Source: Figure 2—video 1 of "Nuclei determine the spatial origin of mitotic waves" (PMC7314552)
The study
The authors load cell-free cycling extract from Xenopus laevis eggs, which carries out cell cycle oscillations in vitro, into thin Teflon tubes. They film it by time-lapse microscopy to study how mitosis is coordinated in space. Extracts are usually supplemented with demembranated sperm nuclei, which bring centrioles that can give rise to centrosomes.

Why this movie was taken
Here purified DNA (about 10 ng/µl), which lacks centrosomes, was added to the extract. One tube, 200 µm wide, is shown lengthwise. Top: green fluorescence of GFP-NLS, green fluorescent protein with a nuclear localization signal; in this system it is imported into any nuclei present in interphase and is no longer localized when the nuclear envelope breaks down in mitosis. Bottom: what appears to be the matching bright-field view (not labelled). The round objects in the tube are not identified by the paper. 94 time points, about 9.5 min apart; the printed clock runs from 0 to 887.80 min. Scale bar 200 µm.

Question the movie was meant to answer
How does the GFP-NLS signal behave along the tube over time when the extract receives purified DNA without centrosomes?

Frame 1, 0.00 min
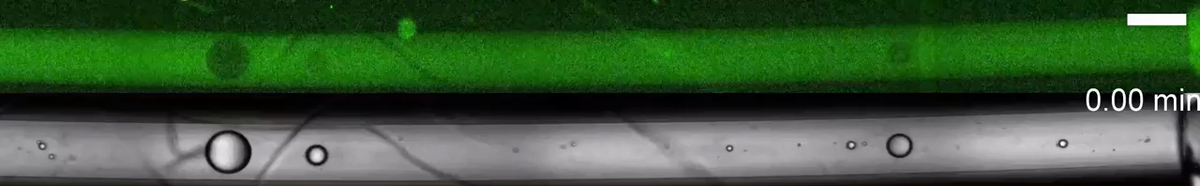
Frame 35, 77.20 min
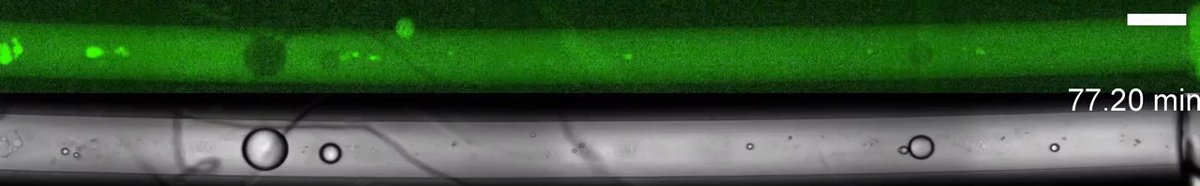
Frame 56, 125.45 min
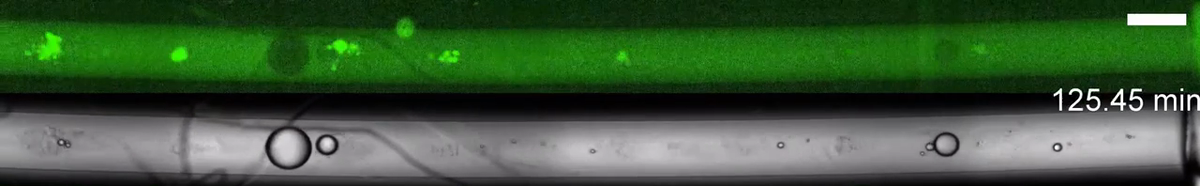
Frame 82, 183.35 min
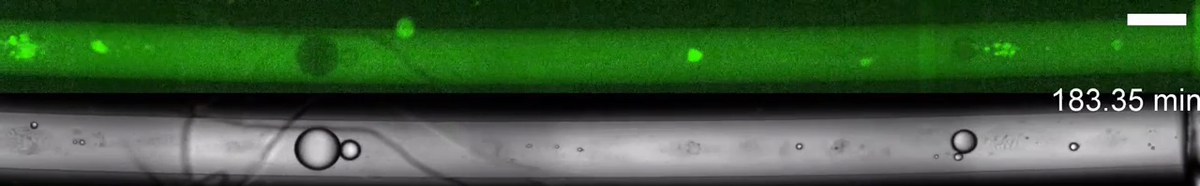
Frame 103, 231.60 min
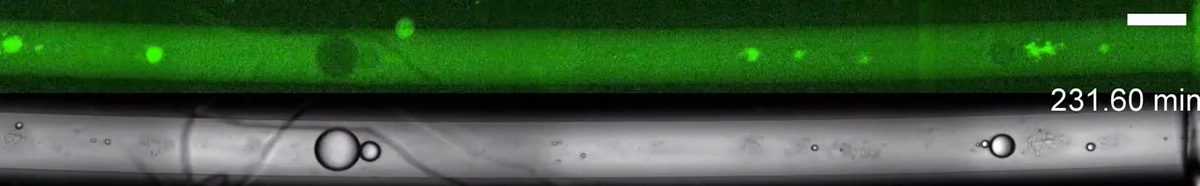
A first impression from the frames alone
Droplets drift steadily while the extract cycles and stop when nuclear cycling fails. Seen in frames: the largest droplet moves roughly 0.75-0.8 mm toward the visible tube end between 0 and about 500 min, at a fairly constant average pace. The far droplet moves about 0.6 mm. Both then stay almost fixed from about 501 to 887 min. The stop falls in the interval when nuclear import and release fail. Evaporation or pressure equalisation would be expected to decay smoothly, and would not need to end at biochemical arrest. Inference: motion may depend on live cytoskeletal or energy-driven activity, or the cytoplasm may gel or lose ATP at arrest. The notes treated drift as a nuisance and did not report this coincidence.

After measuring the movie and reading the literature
Droplets in egg extract halt when cycling ends
In one tube of frog-egg extract, three of three tracked droplets wander and drift for about eight hours and then freeze within about 20 minutes of each other, at about the time the nuclei stop cycling; what causes the stop was not tested.

What was not tested comes first: no inhibitor, bead or sealed-tube control exists in these movies, so the cause of the stop is open.

The coincidence itself is real at tube level. In the purified-DNA tube, 3 of 3 tracked droplets travel 0.6-0.8 mm and then stop, with last movement above noise at 487, 487 and 477 min. The largest keeps 1.4-1.8 µm/min in every 100-min window to 490 min, then less than 0.03. Sideways wandering ends too, and bright-field change over the tube falls more than tenfold. A static speck excludes stage drift. But the coincidence is not local: segments fall quiet 9-76 min after their last nuclear GFP, and beside one persisting clump motion stops before GFP is gone. That pattern suits a tube-wide event, including extract death or gelation, as well as the reader's idea.

"Steady" is wrong. Droplets lurch and reverse, and the far one slowed from about 300 min. The largest lurches near local GFP loss, but only 1 of 3 droplets shows this, and the stricter test fails correction for six comparisons.

A sister tube with importazole shows that cycle-locked transport can occur in this system. Five fronts cross it. In 86% of 100 segment-events material moves away from the start of the front, although the last front gives only 65%; movement exceeds a later control window in 4 of 5 fronts. GFP loss has a consistent phase to the pulse (n=63). In fronts 3 and 4 the right meniscus is still. Three facts weaken the bridge to the main movie. The pulse there lags GFP loss by about 37 min, while the droplet here moves at GFP loss. Droplets here travel one way. And none of 3 other nucleated bright-field tubes stops abruptly; they quieten gradually. The importazole meniscus retreat also slows as motion fades, so evaporation is less clearly excluded than I first wrote.

I give about 0.5 to cell-cycle-powered agitation that ends with cycling. Microtubules or asters as its source are inference from the cytochalasin B in the recipe.

The paper does not discuss the motion; Figure 2D ends before the stop. The nearest opened paper reports post-mitotic bulk flow in actin-intact extract, so this is a new case of a known kind. What remains new is small: a tube-wide droplet stop in one tube and outward pulses in another. Beads with nocodazole or dynein inhibition, and bead recoil after arrest, would decide between lost drive and gelation.

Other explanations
(1) Evaporation or pressure plug flow. For: largest and far droplets have similar mean speeds before their fitted breaks (1.57, 1.52 µm/min), and in the importazole tube the right meniscus retreat slows as internal motion fades (1127, 1118, 1114, 1112, 1110 px at ~805-1052 min), which corrects my first version. Against: transverse wander, reversals, droplets converging, the abrupt stop; fronts 3 and 4 with a still right meniscus. The left meniscus was not measured. ~0.2 as sole cause, ~0.5 as contributor to drift. (2) Gelation at arrest blocking a continuing flow: predicts the common tube-wide stop and loss of transverse motion; no rheology. ~0.3. (3) Extract death (apoptosis or ATP loss) stopping cycle and motion together: fits a stop that is tube-wide rather than local, and the fading nuclear texture after ~500 min; no caspase or ATP readout. ~0.4 as upstream cause, overlapping with 2. (4) Stage drift or splicing: speck static, objects move differently; small shared steps of ~1 px near 780 min are stage-like. <0.02. (5) Obstacle: unlikely, since three of three droplets stop.

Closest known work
Nearest opened: PMC13640693 (passages read): after each mitosis bulk cytoplasm flows over hundreds of µm in actin-intact cycling Xenopus extract, driven by actomyosin. Same: once-per-cycle bulk transport. Different: centrosomes and intact actin there; no stop at the end of cycling in the passages read. PMC7759381 (passages read): microtubules, ER and F-actin co-move outward with asters by dynein and actomyosin; no arrest result in the passages read. PMC7755385 (passages read): nuclei as pacemakers; no drift passage. PMC11237086 (passages read): mitotic and apoptotic waves in similar tubes; no droplet motion. Abstracts only, not opened: PMC10209042 and PMC4850707 (ATP- and pH-dependent cytoplasm mechanics), PMC6264906 (cortex-driven flow in starfish oocytes). Left as new: the tube-wide droplet stop (1 tube) and outward pulses in extract prepared with cytochalasin B (1 tube).

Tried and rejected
Small-particle tracks hopped between objects. Exponential decay fits worse in 3 of 3 droplets. Event-fold test for the largest droplet borderline (p 0.054 permutation, 0.10 circular); far droplet null (p 0.59). Phase test positive in 1 of 3 droplets. Within-front agreement of GFP-off time with the pulse by maximum brightness failed (rho -0.08 to -0.40); with streak ends it was positive but variable (rho 0.19-0.87). Nearest-time match of GFP loss to pulse failed (p 0.74); a phase test allowing an offset was made after that and passed. Local arrest as a travelling front is not claimed. Flow search capped at ±10 px (41 µm) per frame, so large jumps are mis-sized and a few signs may be wrong. No-nuclei tube rejected as a negative. Displacement in the 30- and 250-nuclei tubes was not measured.

